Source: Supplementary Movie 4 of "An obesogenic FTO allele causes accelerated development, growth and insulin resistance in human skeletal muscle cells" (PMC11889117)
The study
The authors use CRISPR prime editing to put the obesity-associated A allele of one FTO variant (rs9939609) into human embryonic stem cells (H1, H7, H9) that carry TT, turn them into several tissues including skeletal muscle, and compare edited with unedited cells.

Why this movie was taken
It shows a 3D muscle organoid made from A-allele cells; Supplementary Movie 3 is the TT counterpart. Myoblasts in a fibrin gel were cast in a PDMS-coated well of a 6-well plate, with two metal needles holding silk threads as artificial tendons, then differentiated for 10 days. One plain colour camera view, no fluorescent marker. Stated length 30 s; no clock or scale bar in the frames. The paper recorded organoids under electrical pulses with a camera; the legend does not say whether pulses are on here, or which cell line is shown.

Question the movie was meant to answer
Does the muscle organoid move during the recording, and if so, where, how far and how regularly?

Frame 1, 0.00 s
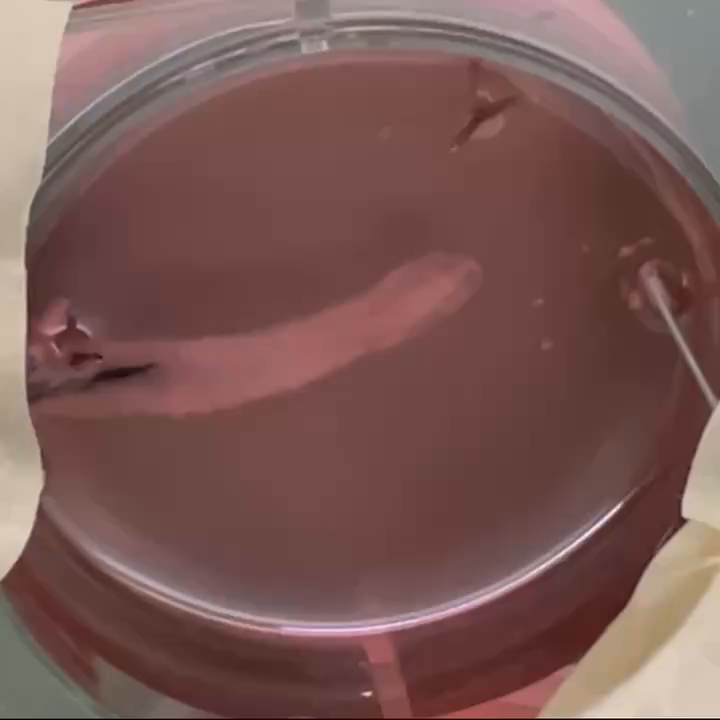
The tissue is a millimetre- to centimetre-scale strip of engineered human skeletal muscle: stem-cell-derived myoblasts carrying the FTO A allele, cast in fibrin and differentiated for 10 days. In such constructs, myoblasts normally fuse into multinucleated myotubes, pull the gel into a compact band, and align along the line of tension between the artificial tendons. Depolarisation of a myotube then releases calcium from the sarcoplasmic reticulum, letting myosin pull on actin; if enough myotubes fire together, the whole strip shortens. The movie probes that last step, since visible movement requires contractile myotubes that are coupled mechanically through the matrix.

The gel has consolidated into a continuous, pale, opaque band with a fairly smooth edge, which fits cell-driven compaction, although individual myotubes and striations cannot be resolved. One end holds a dark strand, probably the silk tendon, and appears anchored there. The other end tapers to a rounded tip that lies clear of the metal rod near the opposite wall, so the strip seems to have lost or never kept its second attachment. It curves gently and is probably under little tension, so a contraction should show mainly as bending or retraction of the free tip. A single frame cannot say whether it is contracting or being stimulated.

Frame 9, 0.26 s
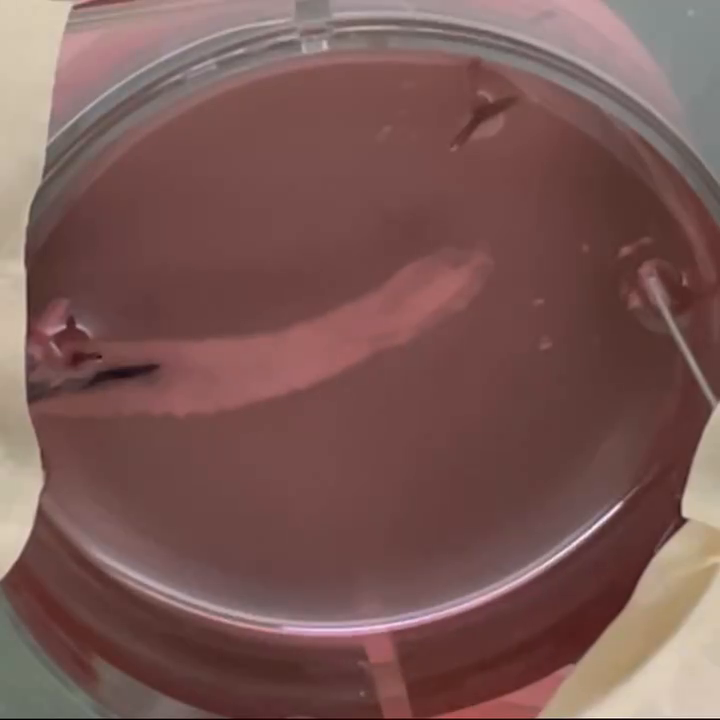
The strip lengthens within a quarter of a second: its free tip goes away from the held end, the opposite of what shortening against a fixed anchor would do. The tip advances toward the metal rod and swings slightly toward the nearer side wall, by about 2% of the visible strip length, at a fairly even pace through the interval. The well, rod and nearby bubbles stay put, so the tissue itself has moved.

The dark strand embedded at the other end slides the same way, but only about a fifth as far, and the middle of the strip moves by an intermediate amount. Most of the motion is therefore extension of the tissue between strand and tip, with a little sliding of the whole strip, so the held end yields slightly without being loose.

One possibility is recoil as myotubes relax after a contraction begun before the recording, since relaxation in engineered human muscle can take tenths of a second. Medium flow or a tug on the hidden end could also do this, although a tug should carry the held end at least as far as the tip; a return stroke that repeats would favour muscle activity.

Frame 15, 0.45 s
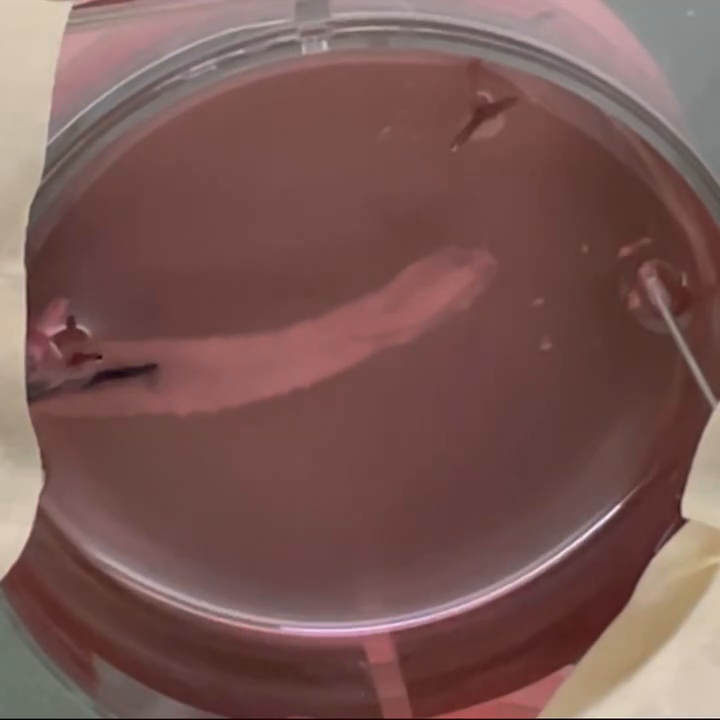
The strip keeps lengthening but more slowly: the outward movement of the previous interval fades to roughly half its earlier speed, and no return stroke has begun. The free tip creeps on toward the metal rod by about 1% of the visible strip length, mostly in the first two-thirds of the interval. The embedded dark strand no longer follows it and stays essentially in place, so the change lies in the free part of the tissue, which is extending or straightening.

A fast shift that slows gradually would fit the later part of myotube relaxation, as calcium is pumped back into the sarcoplasmic reticulum, cross-bridges detach and the stretched matrix recoils. A soft, slack strip settling in viscous medium after a passive push would look much the same. So the slowing does not yet distinguish muscle activity from outside disturbance, and nothing here shows active shortening.

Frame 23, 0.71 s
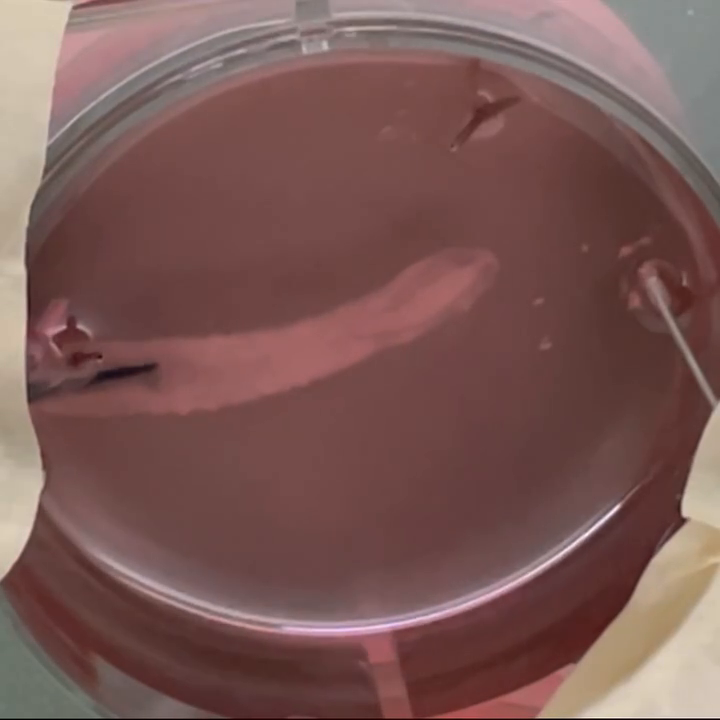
The strip completes its lengthening and then just begins to reverse. The free tip creeps outward by a further 0.6% or so of the visible length until about 0.64 s, while the embedded dark strand stays nearly in place. By 0.71 s the tip and the middle of the strip have both turned back very slightly toward the held end.

The slow outward creep fits the end of relaxation, with cytosolic calcium probably low, few cross-bridges pulling and the soft matrix still recoiling. The strip therefore has no true resting plateau here, only a brief turning point. Because the middle of the strip reverses together with the tip, the turn looks like the tissue starting to shorten, probably as many myotubes begin to pull together. The step is still tiny, and one small reversal cannot show whether it starts a twitch or is a passive wobble. Contractions of single myotubes could also go unseen, because the surrounding matrix would absorb them at this scale.

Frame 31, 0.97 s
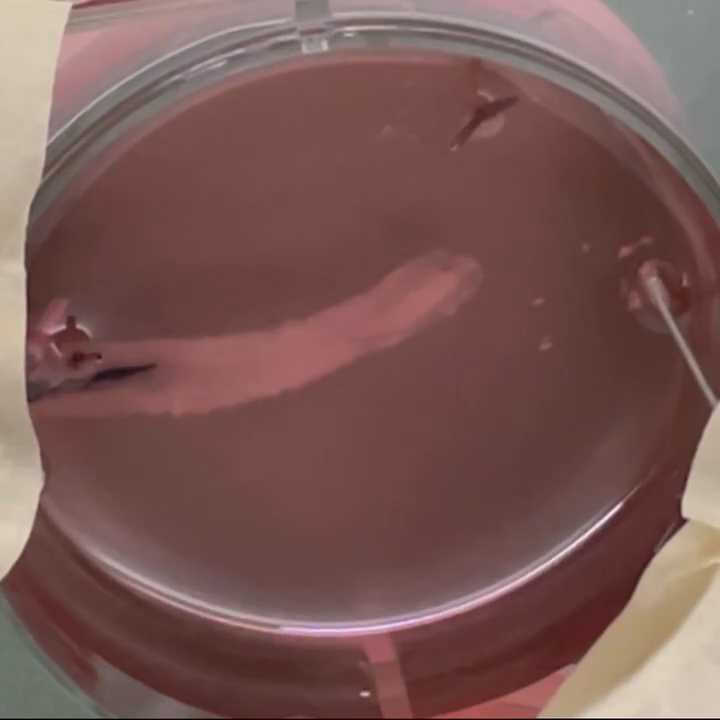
The strip now contracts: its free tip jerks back toward the held end by about 4% of the visible length, the first large movement in the direction shortening would produce. About two-thirds of this happens within roughly 65 ms of 0.71 s and nearly all of it by 0.84 s. The strip then stays short for the rest of the interval. The mid-strip moves back with the tip. The embedded dark strand also moves slightly toward the held end, by about a fifth or less of the tip's travel, while the well stays put, so most of the stroke is shortening between strand and tip, with a little sliding of the whole strip.

Such an abrupt start suggests that many myotubes depolarised almost together, releasing calcium so that cross-bridges pulled in concert. An electrical pulse could synchronise them, but the frames cannot show one, and spontaneous firing remains possible. The hold probably reflects calcium that is still raised, or slow recoil of the matrix. This inward stroke strengthens the reading of the first outward slide as relaxation, although a passive tug is not excluded and one stroke does not establish a rhythm.

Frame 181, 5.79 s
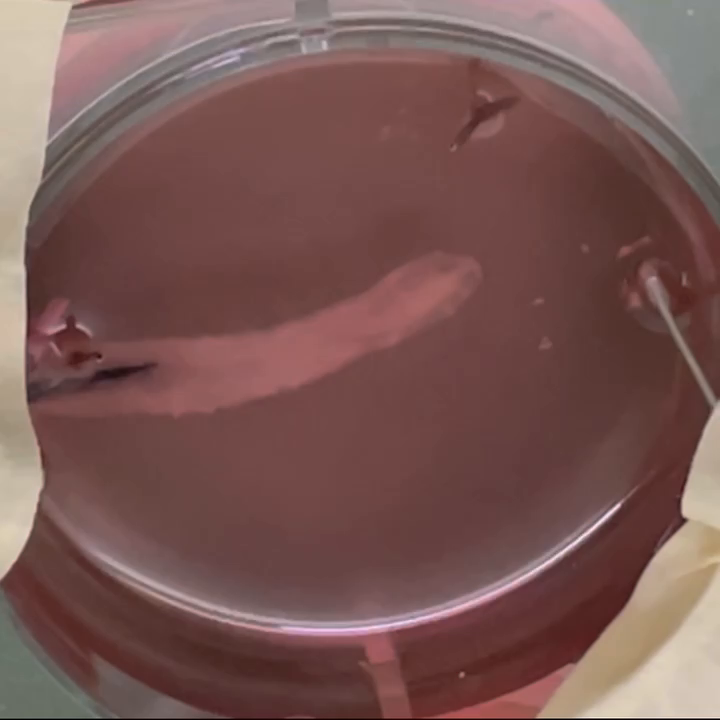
The strip now shows a repeating twitch cycle, consistent with many myotubes contracting together and then relaxing. Over the last second the free tip starts retracted, slides toward the metal rod over roughly half a second, slows to a brief pause, then snaps back within about 0.13 s and holds. This matches the order and the roughly 4% stroke seen at the start, so the period is about 0.96 s, or roughly 1 Hz. The held end moves much less than the tip.

Fast shortening and slower return are typical of muscle, where cross-bridges form quickly after calcium release but relaxation waits on calcium reuptake and matrix recoil. The early outward slide was therefore probably relaxation, and a one-off passive tug no longer fits. Rhythmic shaking from outside is also unlikely, because the rod, bubbles and well do not move with the beat.

The tip returns to nearly the same position as at 0.97 s, with no visible drift or fatigue. Such regularity suggests electrical pacing, but spontaneous firing remains possible; comparable stem-cell-derived human muscle in fibrin starts to contract by itself after 10-14 days (PMC5760720).

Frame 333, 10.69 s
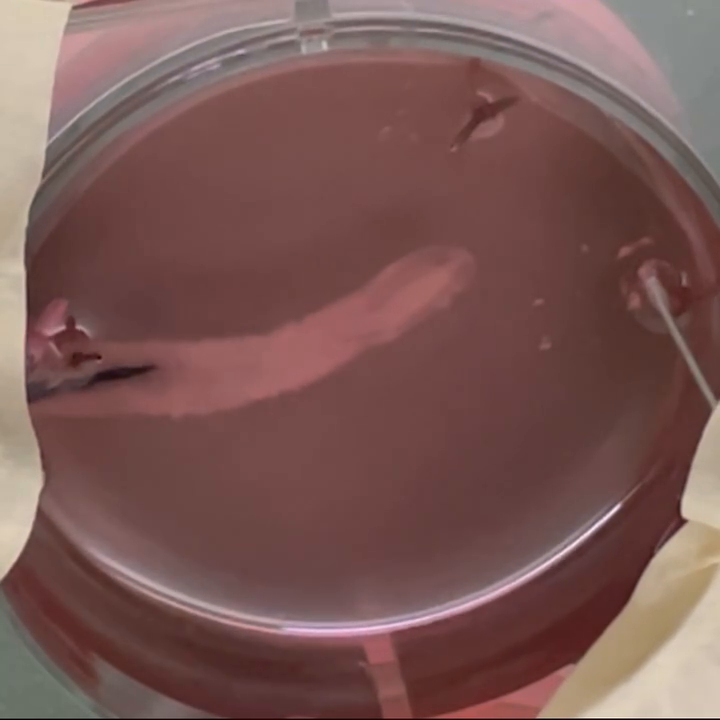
The strip is still twitching about once every 0.96 s, so its myotubes have kept excitation and contraction in step for roughly ten cycles. In the latest cycle the free tip moves outward steadily for a little over half a second, snaps back mostly within about 0.13 s, shortens slightly more and begins to relax. The stroke is still about 4% of the visible length and shows no weakening, so calcium release and reuptake are probably keeping pace, with no sign of fatigue so far.

The posture began to change between about 8.5 and 9.5 s. By 10.69 s the tip lies about 2% of the visible length farther back toward the held end than at 5.79 s, and about as much nearer the side wall toward which it swings in each relaxation, while the embedded strand stays near its place between beats. The small difference in phase does not explain this. The tissue between strand and tip is also 1-2% shorter both when extended and when contracted. Incomplete relaxation could leave such residual shortening, but slow bending of a loosely held strip probably accounts for most of the shift. The steady rhythm still favours pacing without proving it.

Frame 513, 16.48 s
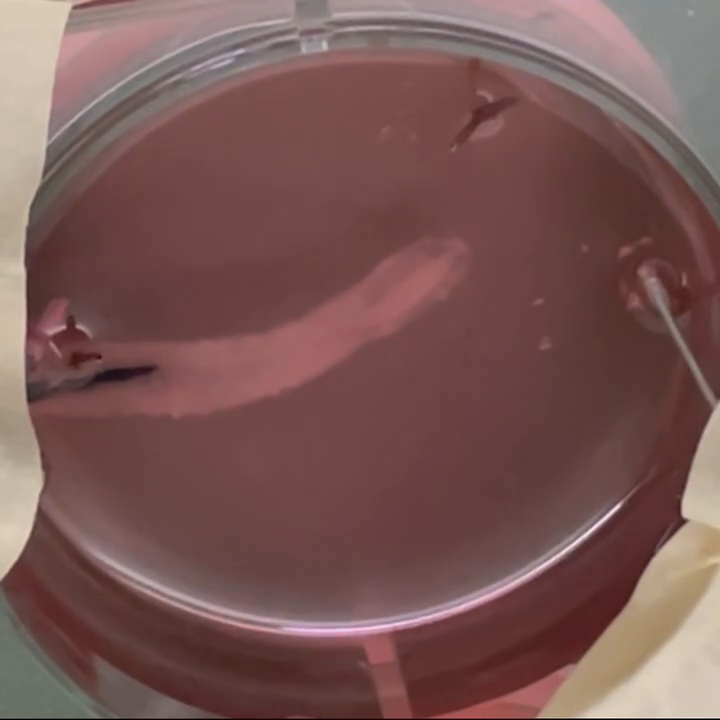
The myotubes still contract together about once every 0.96 s, roughly 17 cycles into the recording. In the latest cycle the free tip slides toward the rod over nearly half a second, creeps on, then snaps back within about 0.13 s, stays retracted for little more than 0.1 s and starts outward again by 16.48 s. The stroke remains about 4% of the visible length, so excitation and calcium cycling show no sign of failing.

The strip's resting posture has kept shifting: at 16.48 s the tip lies about 2% of the visible length nearer the same side wall than at 10.69 s, more than it swings sideways in one beat, although the shift has slowed over the last few beats. The rod and well stay put, and the embedded strand moves only slightly with each beat. The length from strand to tip has hardly changed over this interval, so bending now explains the shift better than accumulating contracture. Myotubes shortening more on the inner side of the curve could produce it, as could repeated strokes nudging a loosely held strip. The steady rhythm fits pacing without proving it.

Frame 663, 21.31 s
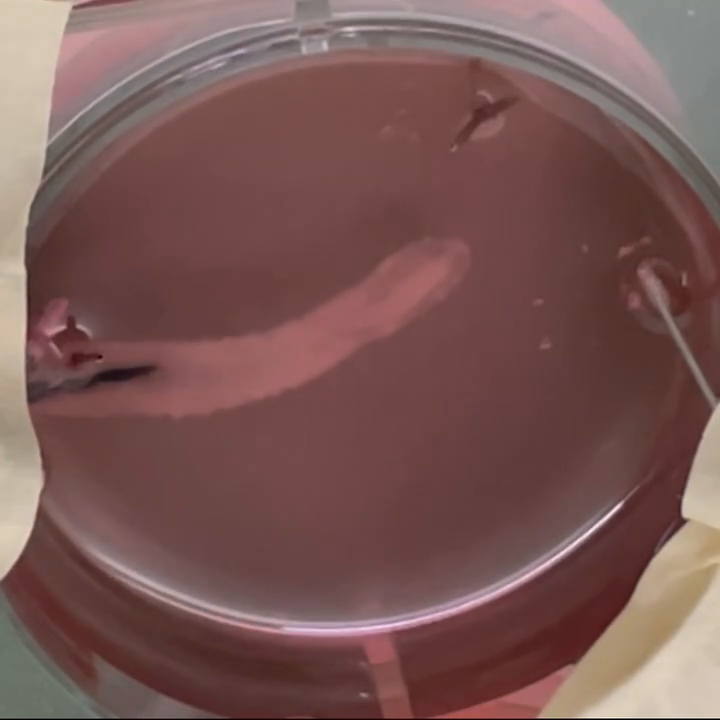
The myotubes keep contracting in step, and the strip has stopped changing its overall posture. At a matching point in the beat, about five cycles later, the contracted tip and the curve of the band coincide with those at 16.48 s, so the sideways shift reported earlier has not continued. This weakens the idea of accumulating contracture or progressive nudging; the loosely held strip has probably settled into a new mechanical balance.

In the latest beat the free tip moves outward for about 0.6 s, fast at first and then slowly, until about 20.92 s. It begins its snap back before 20.99 s, completes most of it by 21.05 s, reaches its shortest near 21.2 s and is starting outward again at 21.31 s. The stroke is still about 4% of the visible length, so calcium release and reuptake appear to be keeping up after some 22 beats, with no visible fatigue. The preserved timing implies an average period still near 0.96 s. Spontaneous twitching in cultured myotubes is often less regular, so pacing remains likely, though no pulse is visible.

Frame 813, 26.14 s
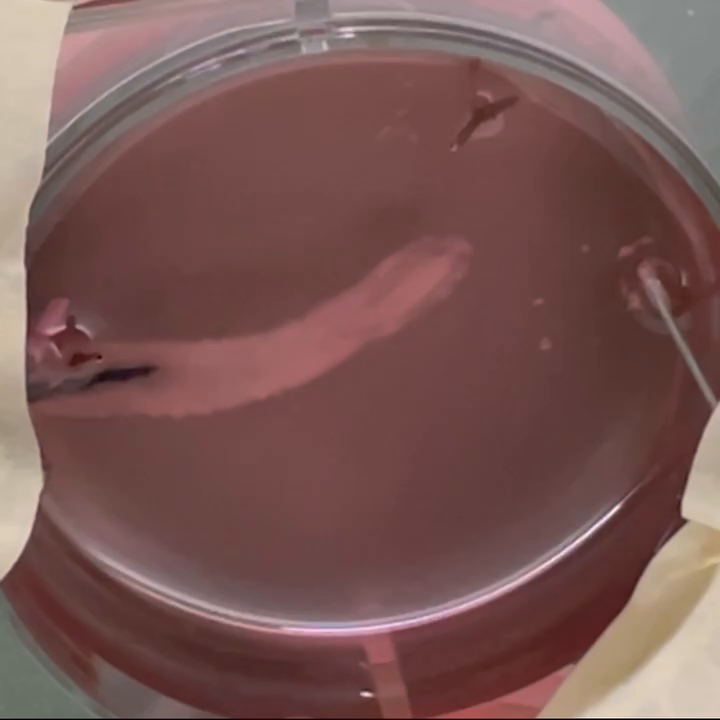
The myotubes are still contracting together on the same beat, about 27 cycles into the recording, and the strip as a whole has not changed. At a matching phase five cycles later, the contracted tip and the curve of the band lie within about half a percent of their places at 21.31 s, which supports the idea that the loosely held strip has settled mechanically.

In the latest beat the free tip does more than half of its outward slide between 25.17 and 25.43 s, creeps farther until 25.75 s, then snaps back mostly by 25.88 s and reaches its shortest near 26.0 s. The dark strand shifts slightly with each beat, so the held end yields a little. The stroke remains about 4% of the visible length at a period near 0.96 s, with no visible fatigue; calcium release and reuptake are probably keeping pace.

This constancy fits pacing, still unproven. A free tip reports shortening rather than force, and nothing here shows whether the A allele alters contraction.

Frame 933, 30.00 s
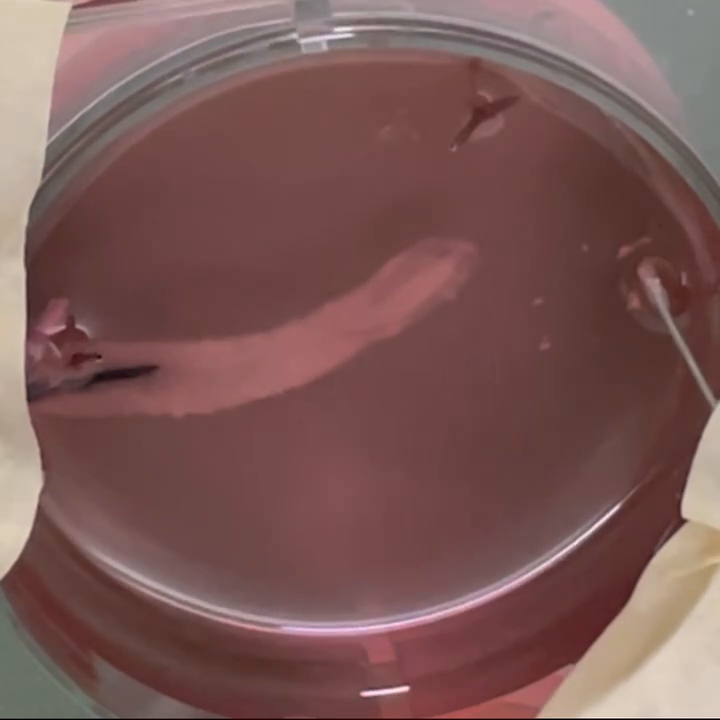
The myotubes complete another synchronous twitch and are starting to relax as the recording ends, 31 contractions in. The free tip moves outward until about 29.5 s, stays extended until just after 29.6 s, and snaps back mostly by 29.74 s. By 30.00 s it has crept out again by roughly 1% of the visible length, probably as calcium is pumped back into the sarcoplasmic reticulum and cross-bridges release. The period is still near 0.96 s and the stroke about 4%, with no visible fatigue. Over the last three beats the tip's whole range has moved back outward by about 1%, so the altered posture is beginning to ease slightly.

The embedded strand follows the tip inward and outward, by about a fifth of its travel. Shortening between strand and tip alone should pull that strand toward the tip, so tissue beside it or hidden beyond it probably contracts too, carrying the strand a little toward the held end.

The A-allele organoid therefore contracts regularly, most visibly at its free end. Pacing remains likely but unproven; the allele's effect on contraction needs the TT comparison.

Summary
This human muscle strip, derived from stem cells carrying the A allele, contracts when its myotubes shorten together and pull on the shared matrix. In muscle, depolarisation releases calcium from the sarcoplasmic reticulum, allowing myosin to pull on actin; calcium reuptake then permits relaxation. The movie shows only the mechanical output. At 0.00 s the strip is retracted; it lengthens outward, reaches its fullest extension near 0.64 s, then snaps back mostly between 0.71 and 0.84 s. It repeats this cycle about every 0.96 s, giving 31 contractions, with a stroke near 4% of visible length and no fatigue. The strip's baseline posture starts to shift sideways at about 9 s, drifts until about 16 s, then nearly holds, easing back by about 1% in the last three seconds. The rhythm continues through the shift, so posture and beat timing are separable. The embedded strand moves with the tip by about a fifth as much, so a small part of the stroke is sliding of the whole strip and most is shortening.

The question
Yes, the organoid moves throughout the recording, and the movie answers this clearly. Movement is greatest at the free tip and smaller at the embedded strand, while well and rod do not move with the beat. The tip travels about 4% of visible length per beat, and the tissue between strand and tip shortens by nearly 5%. With no scale bar, absolute distance is unknown; if the well is a standard 35 mm one, the stroke is roughly 1 mm. The period is near 0.96 s, with no missed beat and no irregularity larger than the time resolution of about 0.06 s. Frames at 0.00 and 0.71 s lie close to the two extremes; 5.79, 21.31 and 30.00 s show persistence. The beat lasts 30 frames, and so does that of the TT organoid in the companion recording; at an ordinary 30 frames per second, which I assume, both would be exactly 1 Hz. Metal clips are held at the well in that TT recording. A shared tempo makes pacing much more likely than spontaneous firing, but no pulse is recorded. How much force the strip makes and what the allele changes remain unanswered; the two strips are mounted and viewed too differently to compare strokes.

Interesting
First, the strip bends sideways by about 4% of its length between about 9 and 16 s, as far as one full stroke, without losing rhythm or stroke size. The tissue between strand and tip also becomes 1-2% shorter, mainly at the start of the shift, so bending dominates. Uneven tone across the strip or slippage of its loose attachment could cause this. I am confident of the shift, not its cause. Tracking both edges during calcium imaging, then repeating after myosin inhibition, would separate active from passive bending.

Second, most of the shortening takes about 0.13 s, but the strip needs a little over a quarter second after its shortest point to return halfway, and it creeps outward almost until the next beat. Older engineered human muscle (9 weeks), held at fixed length and paced at 1 Hz, takes about 0.11 s to peak and 0.15 s to half-relax (PMC9745484), so the return here is slow. Slow calcium reuptake, perhaps from immature sarcoplasmic reticulum, or viscous recoil of an unloaded strip could explain this. The asymmetry is clear; the mechanism is a guess. Simultaneous calcium and force recording, with partial SERCA inhibition, would test it.

Third, the embedded strand moves in the same direction as the tip, so tissue beside or beyond it probably contracts too, though a yielding mount is possible. My confidence is moderate. Imaging the whole construct, with pulses logged and then switched off, would test this and the pacing.

